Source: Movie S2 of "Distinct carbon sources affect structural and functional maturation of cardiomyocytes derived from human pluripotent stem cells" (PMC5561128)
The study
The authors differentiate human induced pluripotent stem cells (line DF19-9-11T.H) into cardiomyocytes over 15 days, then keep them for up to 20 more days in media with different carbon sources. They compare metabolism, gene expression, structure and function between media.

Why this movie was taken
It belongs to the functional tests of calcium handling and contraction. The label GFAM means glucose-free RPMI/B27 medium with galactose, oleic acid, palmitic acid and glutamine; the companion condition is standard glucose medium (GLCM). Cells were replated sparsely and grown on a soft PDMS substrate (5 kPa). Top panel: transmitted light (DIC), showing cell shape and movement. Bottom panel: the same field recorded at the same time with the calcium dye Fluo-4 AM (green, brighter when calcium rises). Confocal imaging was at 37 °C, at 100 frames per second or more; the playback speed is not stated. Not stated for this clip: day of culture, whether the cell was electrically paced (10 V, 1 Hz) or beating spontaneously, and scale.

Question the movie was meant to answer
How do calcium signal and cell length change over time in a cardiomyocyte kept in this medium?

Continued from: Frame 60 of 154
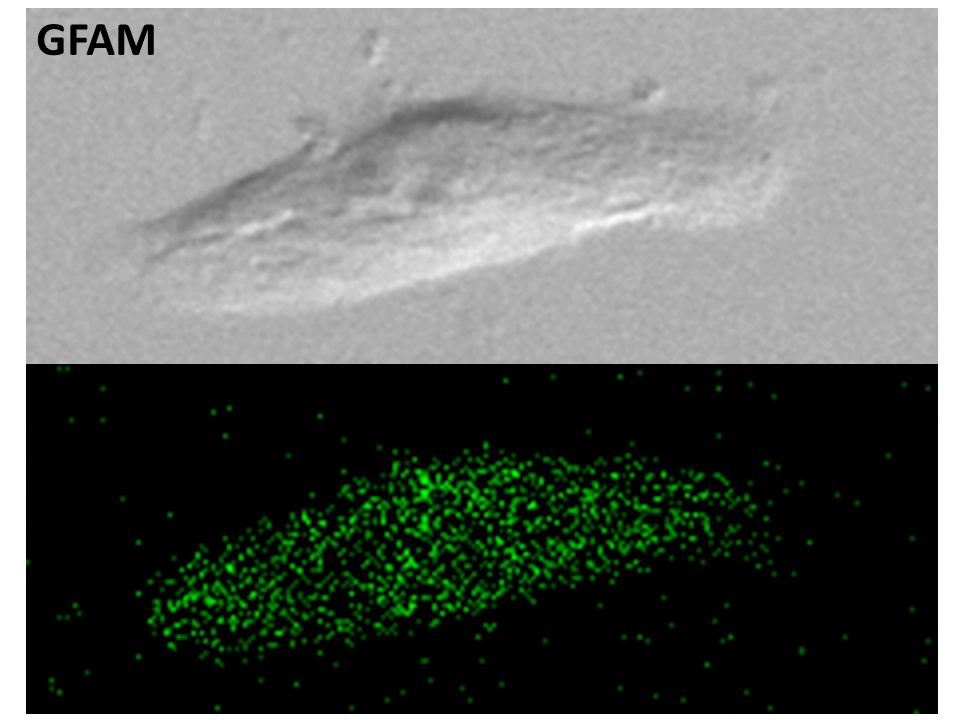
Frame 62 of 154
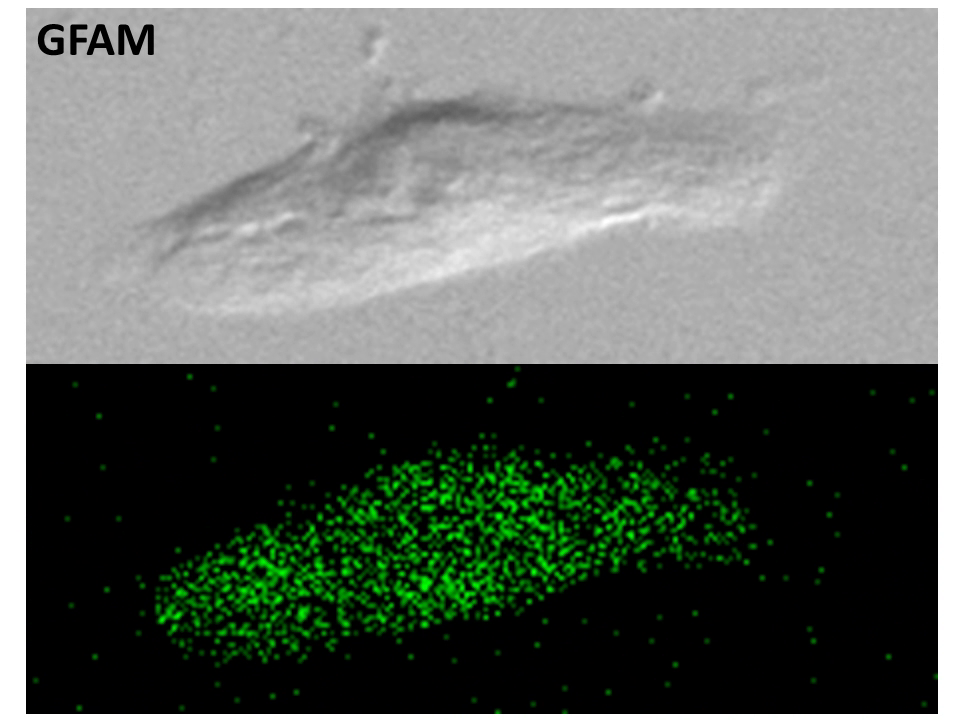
The cardiomyocyte starts to shorten while its cytosolic calcium still climbs. Fluo-4 signal thickens at frame 61 and again at frame 62 along most of the cell body, meaning that calcium entry and release still exceed removal. Both ends have already moved slightly inward at frame 61, and by frame 62 the tapered end has drawn in further, with the streaks near it shifted as well. The myofibrils are therefore pulling from both sides. That slight shortening could concentrate the dye a little, but not enough to explain the whole rise.

Movement again trails calcium by about one frame, probably while crossbridges begin to build force and take up the slack in the cell's elastic elements and soft substrate. The lag matches the first pass because these are the same images, so it adds no independent evidence of reproducible coupling.

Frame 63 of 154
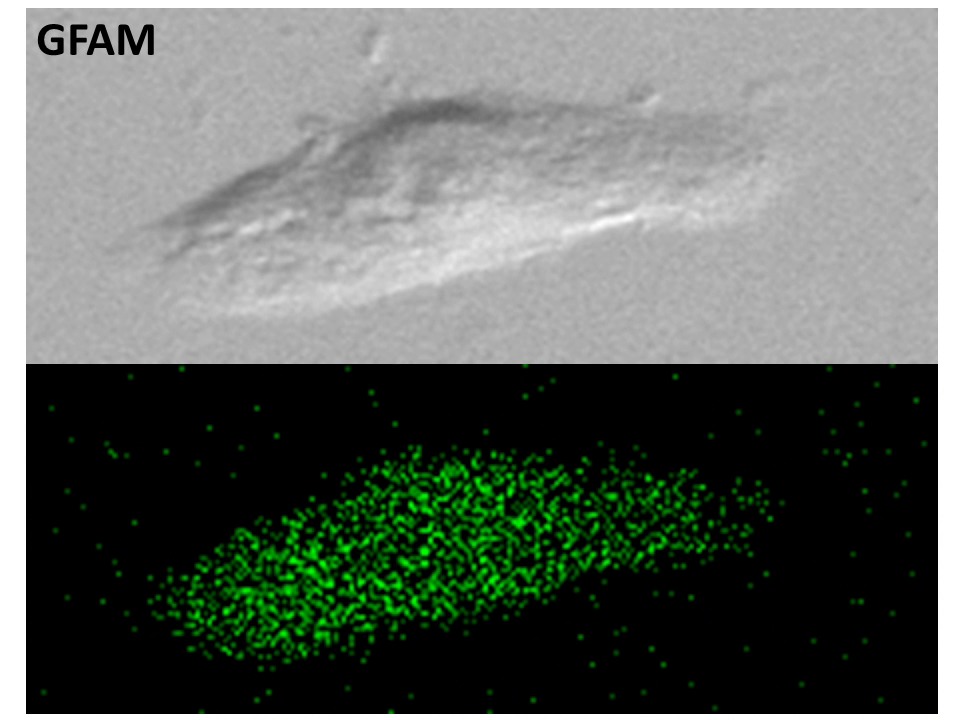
The cardiomyocyte is now clearly contracting, its myofibrils pulling harder while cytosolic calcium stays high without rising further. The tapered end moves most: its tip, lower margin and nearby streaks draw toward the cell centre, leaving a faint strand beyond the tip that is probably an attached process or strained substrate surface. The blunter end draws in too, by about half as much, so force is acting from both sides.

Fluo-4 summed over the cell is no higher than at frame 62. Only the region behind the tapered tip looks denser, and dye-filled cytoplasm gathering as the cell shortens could contribute there. Calcium entry and release are now about balanced by removal, while crossbridges already activated through troponin C keep cycling.

This is the same recorded moment as frame 13, so it adds no second measurement.

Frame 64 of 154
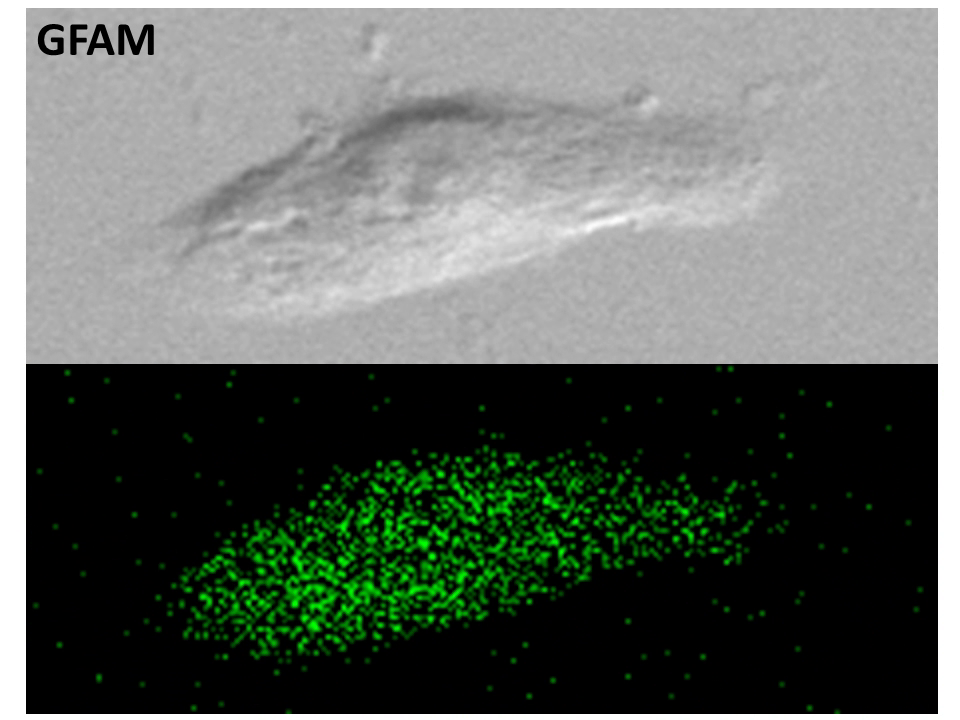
The cardiomyocyte keeps shortening while its cytosolic calcium stays level, so myosin is still pulling without a further rise in its trigger. The tapered tip and the streaks behind it draw inward again, and the Fluo-4 footprint retracts with them. The blunter end also draws in by a smaller amount, more convincingly in DIC than in its sparse Fluo-4 edge, so the contraction remains two-sided.

Fluo-4 density over the cell body is about unchanged. Since shortening should concentrate the dye slightly, steady density could hide a small early fall in calcium. Troponin C probably remains well occupied, letting crossbridges keep cycling until elastic resistance from the cell and soft substrate balances their force.

This is frame 14 shown again, so the agreement in timing says nothing about how regular the cell's beats are.

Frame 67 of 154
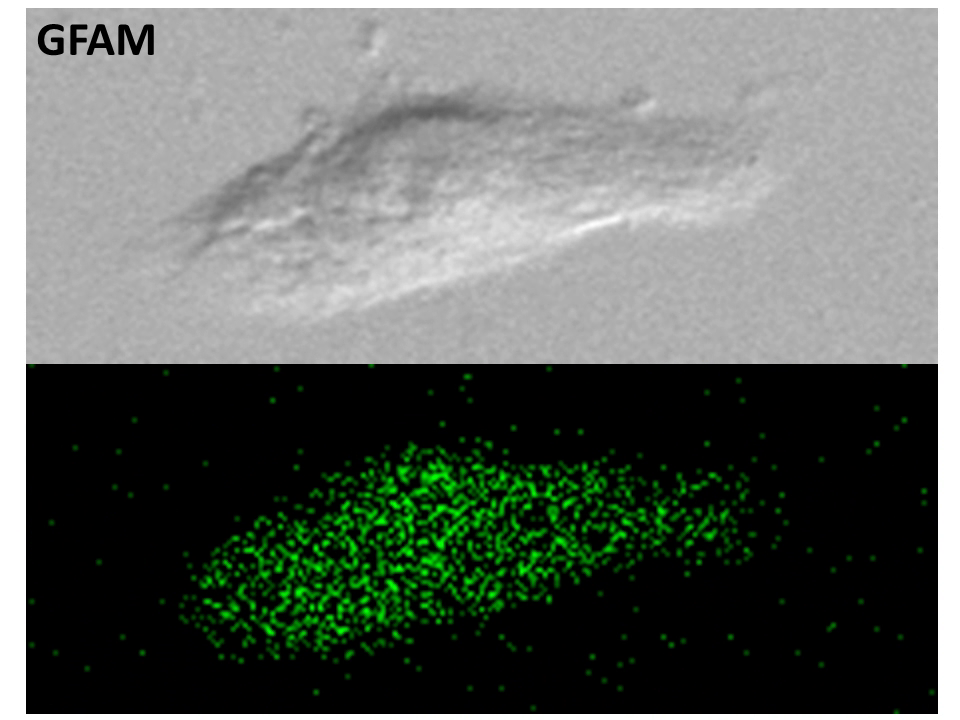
The cardiomyocyte reaches full shortening, and its cytosolic calcium has begun to fall. Over these three frames the lower margin of the tapered end and the nearby streaks shift toward the cell centre, and the Fluo-4 footprint retracts with them. The blunter tip also draws in, about half as far, before both ends come to a halt by frame 67. Most of the pull is in the middle of the cell: texture on the inner side of the blunter half moves nearly as far as the tapered tip, so the outermost blunter region is stretched, probably because it has fewer myofibrils or firmer adhesions.

Fluo-4 over the whole cell drops by about a tenth. It becomes sparser toward the tapered end and denser in a patch near the upper mid-cell margin. Shortening should concentrate dye, so thinning at the end that retracts most suggests that calcium is already falling there, although shift out of the focal plane could add to it. The patch, in contrast, is still gaining signal, so its calcium may peak later.

These are the images of frame 17, not a second measurement.

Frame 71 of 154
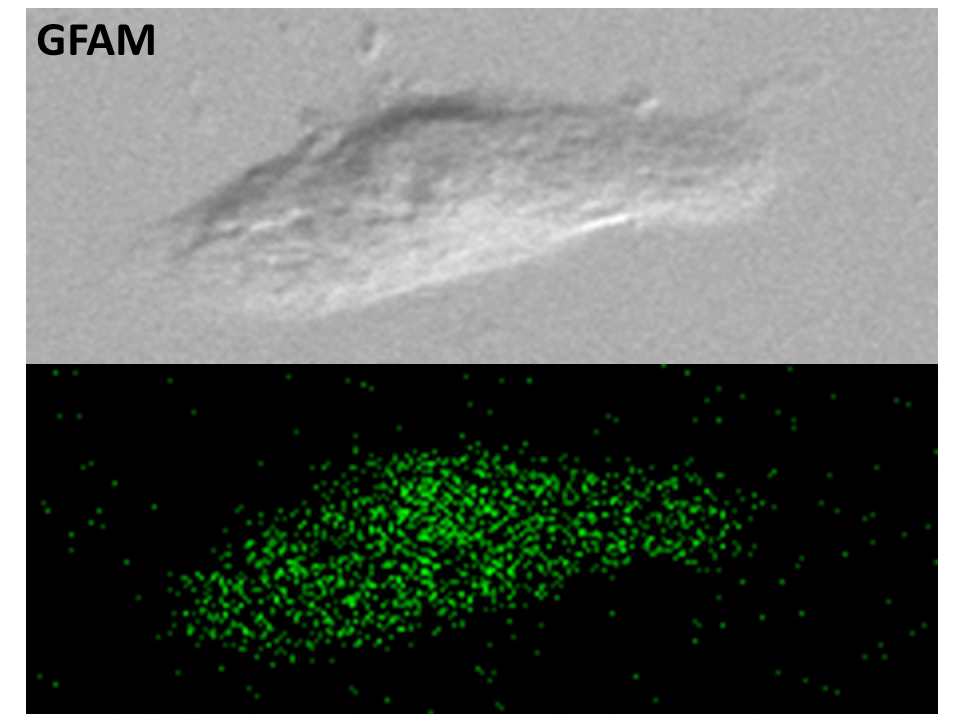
The cardiomyocyte has turned from contraction to relaxation, as calcium removal overtakes entry and release. Fluo-4 thins steadily from frame 67 to 71, down to nearly three quarters of its beat amplitude and still far above rest. Meanwhile the tapered end and its Fluo-4 footprint creep back outward, and the blunter end extends by a similar distance. Some crossbridges have probably detached, letting the stretched substrate and titin begin to recoil. This small lengthening would dilute the dye too little to explain the loss.

A rounded patch near the upper mid-cell margin stays denser than it was at the early peak, while the cytoplasm around it thins. A merely thicker region should fade in proportion, so this points to later and slower calcium clearance, most likely in the nucleus. In other cardiomyocytes SERCA on the nuclear envelope mainly faces the cytosol, so nuclear calcium has to diffuse out before it is pumped away (PMC6466844). Without a nuclear marker that remains an inference.

The frames repeat the first pass, so the turn to relaxation is not independent confirmation.

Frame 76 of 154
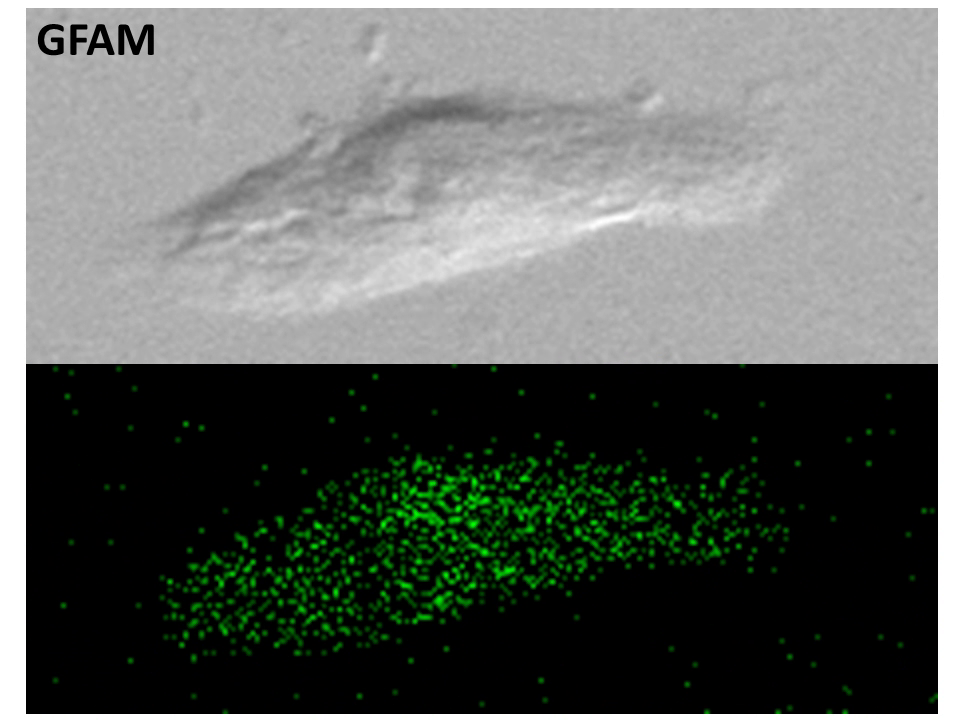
The cardiomyocyte goes on relaxing from both ends as calcium removal continues to outpace entry and release. The tapered tip and the streaks behind it slide steadily outward, and the blunter end, already extending at frame 71, keeps moving out, so that about half of the shortening is undone. The Fluo-4 footprint lengthens with them, so cytoplasm is being drawn back out. As troponin C loses calcium and crossbridges detach, recoil of the soft substrate and of titin is probably restoring length.

Fluo-4 falls to a little over half of its beat amplitude, and lowest toward the tapered end. Lengthening can account for only a little of that loss. The outline of the upper mid-cell patch looks ragged in a single noisy frame, but the patch holds its place in the cell and still carries about the signal it had at the early peak, while its surroundings have lost a third or more. This supports slower nuclear clearance over thicker cytoplasm.

The stage is that of frame 26, replayed.

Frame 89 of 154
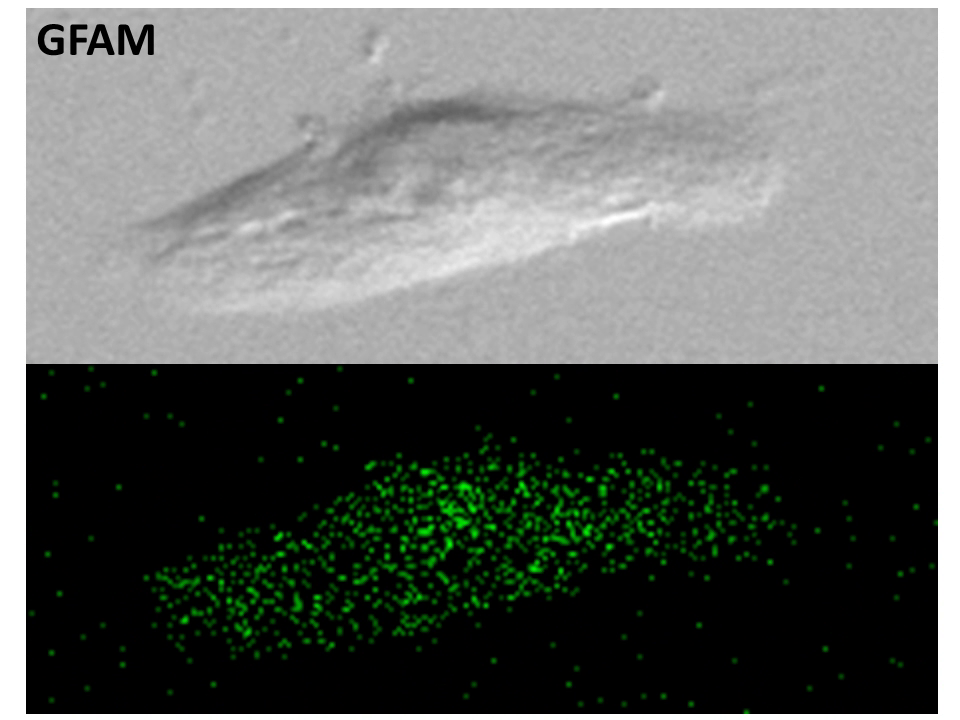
The cardiomyocyte continues to relax, recovering most of its length while cytosolic calcium falls only part of the way. The tip and its nearby streaks glide steadily outward and the Fluo-4 footprint follows; the blunter end also extends, by a smaller distance in keeping with its smaller retraction. Elastic strain is therefore being released along the cell, probably as crossbridges detach and the stretched substrate and titin recoil.

Fluo-4 thins at first and then nearly levels off at about 40% of its beat amplitude, so SERCA and the sodium-calcium exchanger are no longer far ahead of remaining influx, release and leak. The upper mid-cell patch is fading at last, but it still holds roughly three quarters of its gain, clearly more than its surroundings. That favours slow nuclear clearance over thicker cytoplasm, although a nuclear marker would be needed to settle it.

This stage, 29 frames after the upstroke, is frame 39 shown again.

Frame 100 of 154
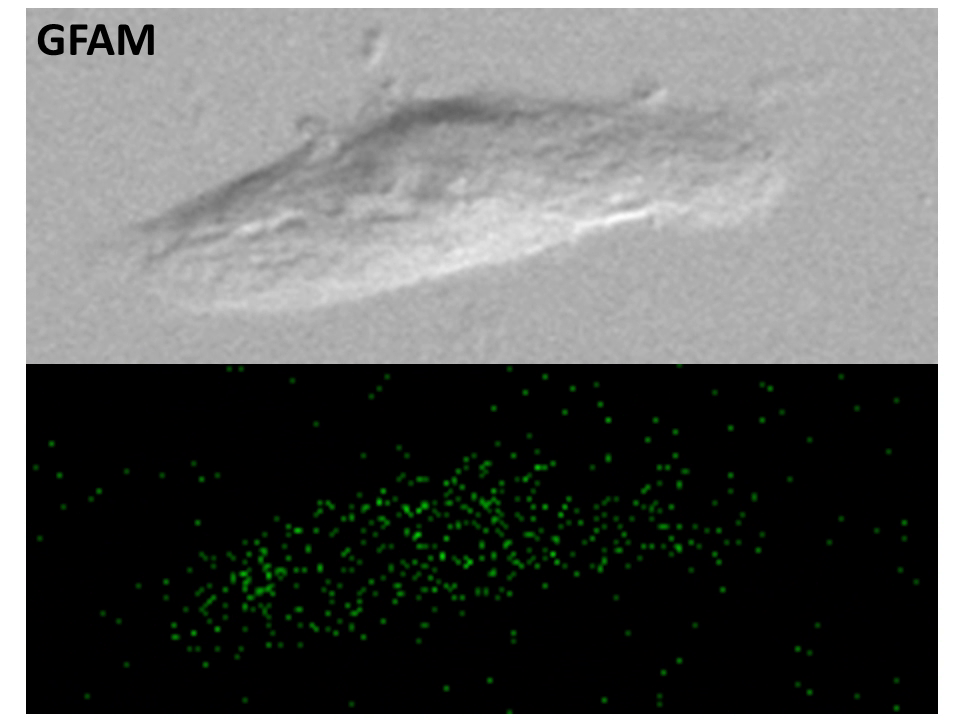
The cardiomyocyte lingers in late relaxation through frame 98, still holding a trace of shortening alongside a large residue of cytosolic calcium. Fluo-4 stays at about 40-45% of its beat amplitude with no net fall, so SERCA and the sodium-calcium exchanger are only balancing influx, release and leak. The tapered end creeps at most slightly outward, which fits a few crossbridges staying active while some calcium remains on troponin C. Frame 99 holds the image of frame 98.

At frame 100, Fluo-4 is back at its resting level along the whole cell, and the lower margin of the tapered end sits slightly further out. Calcium pumps would not clear a stalled tail this suddenly, let alone twice at the same stage, about 40 frames after each upstroke. The resting image is the one that opened the movie, so this is a second restart. The movie shows one contraction in detail, ending before calcium has recovered, and gives neither a beat rate nor a complete decay time.

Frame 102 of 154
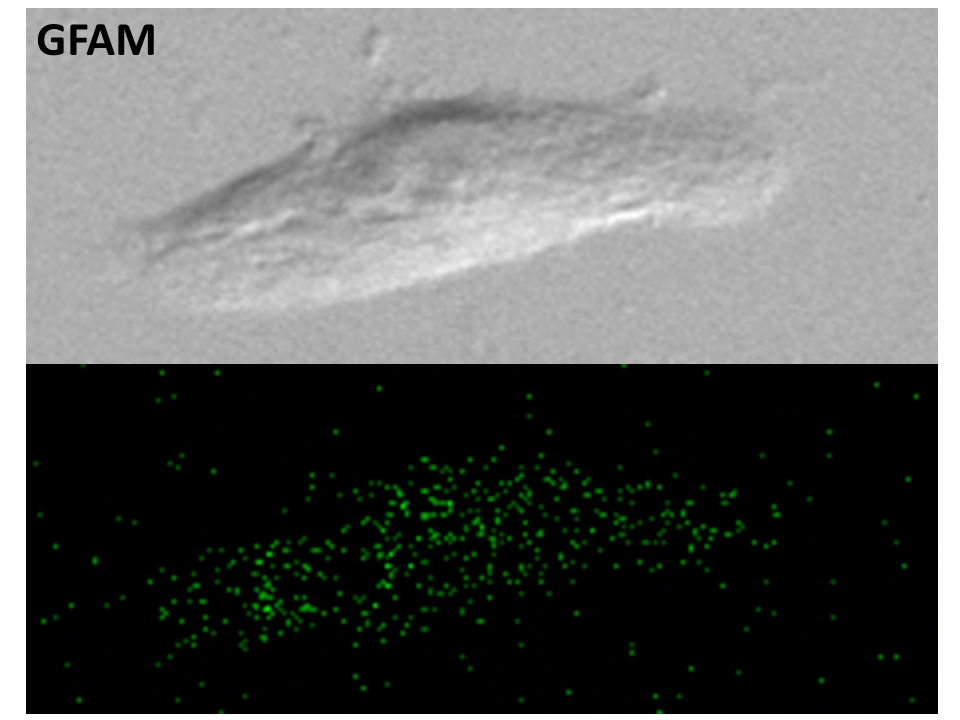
The cardiomyocyte is at rest between beats, with no change in calcium or length. Fluo-4 stays sparse along the cell through frames 100 to 102, varying by no more than photon noise, and both ends hold their positions.

Steady low calcium means that SERCA and the sodium-calcium exchanger are probably balancing leak and influx, leaving too little calcium on troponin C to sustain visible shortening. Signal remains somewhat denser in a small spot behind the tapered end and in mid-cell. Thicker cytoplasm or dye trapped in organelles could explain this as well as locally higher calcium.

These are the same resting images that opened the movie, so they show what the resting cell looks like but not how completely it returned to rest after its beat.

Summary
This stem cell-derived cardiomyocyte shows one cycle of excitation-contraction coupling. Fluo-4 is low and the cell long until frame 9. At frame 10 calcium rises along the whole cell within one frame step, fitting membrane-wide excitation that opens L-type channels, probably amplified by ryanodine receptors. At frame 11 both ends begin to draw inward, as expected once calcium-bound troponin lets crossbridges pull. Calcium is highest in frames 12-15 and already falling by 17, when shortening is maximal. Both ends then relengthen, about half by frame 26 and well over four fifths by frame 39, probably through SERCA and sodium-calcium exchange with elastic recoil of cell and substrate. Calcium stalls at about 40-45% of its beat amplitude and stays there to frame 49.

Everything after that is replay. Frames 51-99 and 100-148 repeat the first pass down to single dye grains, and frames 149-154 show only its resting opening. The sudden calcium drops at frames 51, 100 and 149 are restarts.

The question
The movie answers this partly. Order and direction are clear: calcium rises first (frame 10), visible shortening follows about one frame later (frame 11), calcium levels off at frame 12, shortening peaks at frames 16-18, and length then recovers further than calcium. Peak shortening is about 7-8% of cell length.

Only one beat is recorded, and it ends before calcium returns to rest. The movie therefore gives no full decay time, beat rate or variability. Without scale, frame interval or calibration, the time course and calcium concentration cannot be stated in real units, and the brightest dye grains are clipped in the display, so the fractions are approximate. The companion glucose movie also loops one beat, and its cell does return to resting Fluo-4 before its clip ends. With one cell each and unstated frame intervals, no effect of the medium can be inferred.

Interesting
First, the contraction is uneven. The tapered tip moves about twice as far as the blunter tip, but texture on the inner side of the blunter half moves almost as far as the tapered tip. The shortening is thus in the tapered end and middle, while the outer blunter region is stretched. It may hold fewer myofibrils or firmer adhesions. The pattern is measured; its cause is a guess. Traction force microscopy with alpha-actinin and vinculin staining could separate these.

Second, calcium remains raised after most length has recovered. Other iPSC-derived cardiomyocytes also show a longer calcium than contraction tail (PMC5754453), but a standstill near 40% is striking. Slow SERCA clearance (SERCA expression is low in such cells, PMC4055054), continuing influx, steep calcium dependence of force or buffering by high-affinity Fluo-4 could explain it. A longer recording, a low-affinity indicator, caffeine pulses and SERCA or exchanger inhibition would help, compared between media in many paced cells.

Third, calcium clears at different rates within the cell. A rounded patch near the upper mid-cell margin peaks later (frames 16-22) and keeps about 70% of its gain in frames 38-49, when most of the rest keeps a quarter to a half. It is not unusually dense at rest or at the early peak, so thickness alone does not explain it. Slower nuclear than cytosolic kinetics are known in human stem cell-derived cardiomyocytes (PMC6466844), making the nucleus the best guess; a nuclear marker would test it. Separately, a small spot behind the tapered end is bright in the average of the resting frames, possibly trapped dye.

